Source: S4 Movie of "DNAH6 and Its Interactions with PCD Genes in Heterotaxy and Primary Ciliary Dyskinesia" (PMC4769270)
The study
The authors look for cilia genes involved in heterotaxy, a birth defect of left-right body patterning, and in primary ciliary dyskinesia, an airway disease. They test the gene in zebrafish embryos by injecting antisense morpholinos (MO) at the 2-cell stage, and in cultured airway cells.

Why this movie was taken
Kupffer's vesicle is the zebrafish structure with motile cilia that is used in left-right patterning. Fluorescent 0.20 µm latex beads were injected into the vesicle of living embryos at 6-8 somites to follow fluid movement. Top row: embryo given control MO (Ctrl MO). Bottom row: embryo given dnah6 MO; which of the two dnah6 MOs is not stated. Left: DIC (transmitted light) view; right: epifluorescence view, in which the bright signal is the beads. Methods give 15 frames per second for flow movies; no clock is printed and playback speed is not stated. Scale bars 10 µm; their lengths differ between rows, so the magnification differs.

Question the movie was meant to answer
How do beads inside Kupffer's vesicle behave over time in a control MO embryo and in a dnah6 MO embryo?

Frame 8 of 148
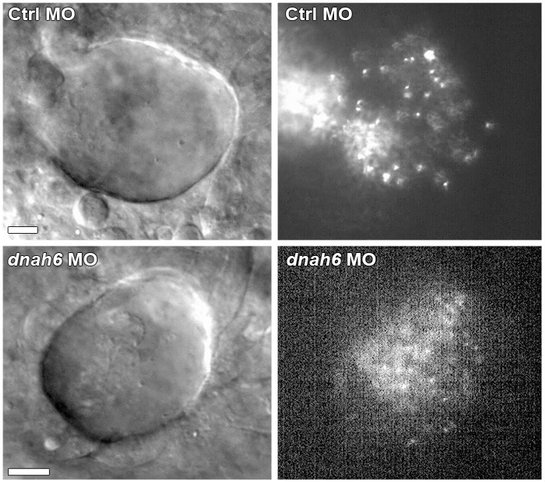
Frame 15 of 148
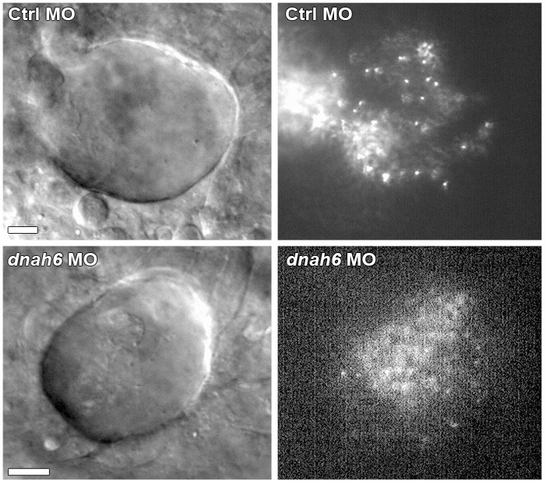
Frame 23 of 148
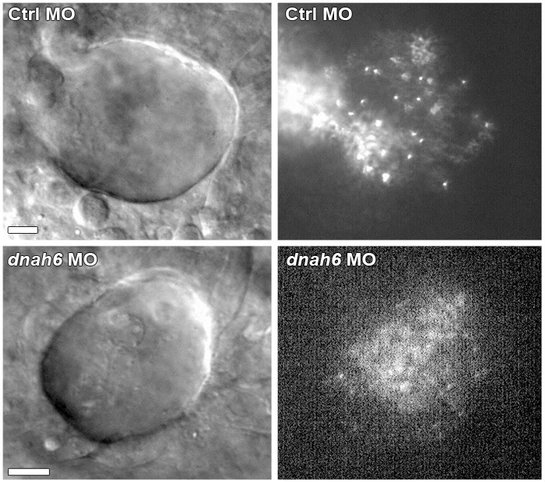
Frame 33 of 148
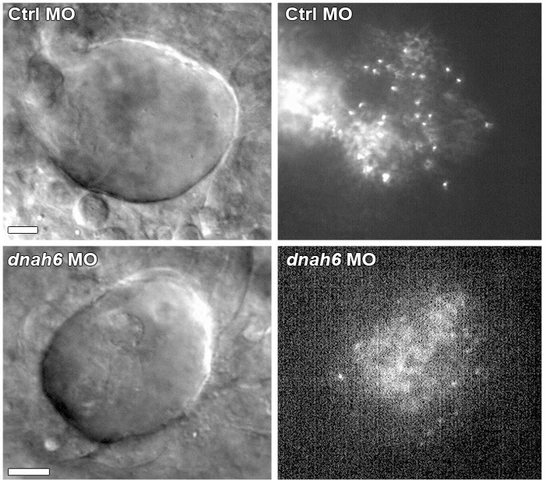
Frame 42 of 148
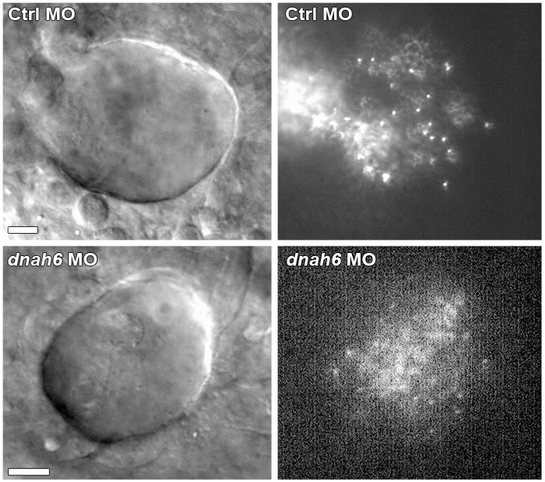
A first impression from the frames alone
Residual morphant drift may be a tilted or split circulation, not just a weak copy of the control vortex. The notes record lower-wall beads creeping toward the side wall, side-wall beads rising, and upper-wall beads also drifting toward the side wall. These streams would converge at the upper bend. Fluid in a closed sac cannot accumulate there, so it must return inward or at another depth. A side-wall point moving inward near frame 129 would fit an inward return. Two inferred options are a roll whose axis lies partly in the image plane, or two counter-rotating cells. Either would mean some cilia still push but no longer set the normal axis. The steps are near-diffusive, so the geometry is tentative.

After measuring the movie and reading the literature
Weak, lopsided flow persists after dnah6 knockdown
In the one knockdown fish embryo shown, described by the authors as having no flow, beads jiggle by thermal motion but also drift slowly, and beads along both the lower and upper walls move toward the same side, which a fainter copy of the normal whirlpool would not give.

Three tests the tilted-axis claim needs cannot be run here: other depths, known body axes, and more morphants. This is one embryo in one plane.

Kupffer's vesicle is a sac whose beating cilia normally drive one whirlpool. The source paper says flow was not observed in the dnah6 morphant of this movie. The first reader suspected a leftover flow with the wrong shape.

The beads mainly diffuse, at about 1.3 um2/s, and successive steps are nearly uncorrelated. Single tracks therefore cannot show flow, but pooled motion can. Lower-wall beads drift right at about 2.4 um/s (24 of 30 track pieces), right-wall beads rise at 1.3 (25 of 32), and upper-wall beads also drift right at 1.2 (26 of 37). Removing the three strongest pieces at each wall keeps every sign. A method that does not link beads agrees in direction and flips when frames are reversed. On the control it recovers the anticlockwise vortex, with leftward flow at the upper wall. Simulated Brownian beads give no drift, and a centred weak vortex gives leftward upper drift. Rightward drift is strong at top and bottom and near zero between, which a rigid vortex with a shifted centre does not give. Tissue drift is too small, and the sac walls do not close in as a leak would require.

So the observation holds, with limits: at the strictest threshold the upper-wall drift is not significant, and away from the bright cluster it rests mostly on four of 18 pieces. The interpretation holds in part. A rotation of the control's sign remains at about one sixth of its strength, plus a rightward part. The middle is still to slightly rightward, which speaks against an in-plane counter-rotating pair and against the inward return suggested near frame 129. A return at another depth is inferred; defocused beads did not reveal it.

The cause is untested. Cilia number is unchanged but few are motile (Fig 3I), and these could push along an abnormal axis. A published model has a tilted vortex when cilia are untilted. Yet a tilted mount or an off-equator focal plane would look the same.

The paper counts 3 of 9 morphants as reduced and 6 as absent, so weak flow is not new; its geometry is not analysed. Erratic flow is known in myo1D and vangl2 mutants, and random slow flow in a mouse node with few motile cilia. I rate this a new case of a known kind.

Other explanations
1. Normal-axis weak vortex seen obliquely: tilted mount or focal plane off the equator. Gives the same image; body axes are unmarked. About 0.4, the main rival and untested.

2. Only diffusion (legend: flow not observed). For: near-linear MSD. Against: three walls drift at about 4 SE, two methods agree, Brownian null near 0+-0.34. About 0.07.

3. Weak vortex with a displaced centre. For: a rotation fit puts the centre at y 53 px, near the upper wall. Against: vx would change monotonically with height if rotation were rigid; it is U-shaped (0.82+-0.23) and the upper wall moves right. A non-rigid vortex is not simulated. About 0.1.

4. Two counter-rotating cells in the image plane. Needs leftward flow through the middle; the inner region is still to slightly rightward. About 0.05. Cells stacked in depth are not excluded.

5. Stage, tissue or focus drift: about 0.05 um/s. About 0.02.

6. Leak from the injection hole or lumen growth. Wall patches shift apart by only about 0.4-0.6 px, no shrinkage; a steady through-flow near 1 um/s should shrink the sac. Assumes the DIC and bead views are from the same time, which is not stated. About 0.04.

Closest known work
NEAREST: PMC4980428 (passages read). Model of 3D KV flow: untilted cilia in a natural distribution give a vortex whose centreline points to the anterior-dorsal cluster, so particles leave the coronal plane, 'which is not observed in experiments'; an untilted equatorial ring gives opposite vortices in the dorsal and ventral halves. Same: off-axis or split circulation. Differs: theory, wild-type cilia. LEFT AS NEW: one measured example, in a dynein knockdown, of slow same-side drift at opposite walls; tilt itself is not shown.

PMC5955935 (passages read): myo1D and vangl2 mutants have motile, misoriented cilia and erratic KV flow. Same: disturbed flow geometry by beads. Differs: orientation genes.

PMC5544429 (passages read): computed 3D angular-velocity vector per vesicle, large embryo-to-embryo variation. Differs: wild type, computed.

PMC6586612 (passages read): mouse Efcab1 mutant node, under 15% motile cilia, slow flow in random direction. Differs: mouse node.

PMC8047213 (passages read): pkd2 knockdown slows KV flow with altered or normal pattern. PMC6008050 (passages read): dynein-assembly mutants with KV cilia motility defects; no flow geometry in what I read. PMC6124027: only the abstract opening seen, few-cilia node model.

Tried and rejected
Pure diffusion (simulation, sign-flip). A few beads carrying the result: dropping the three strongest pieces per wall keeps all three signs, p 0.014 or less. Centred weak vortex. Rigid displaced vortex (U-shaped profile). Stage or tissue drift. Leak (walls do not close in). Fixed-pattern or linking bias (frame reversal, lag doubling, link radii, linking-free). In-plane counter-rotating pair and in-focus return.

Results against my reading: strictest threshold not significant at the upper wall (p 0.22) and weak at the lower (p 0.08); 11 of 37 upper pieces do not go right; no reversed flow among defocused beads, though that filter separates depth poorly; planted rotation plus uniform drift did not fit the inner region. A check failed on an import.

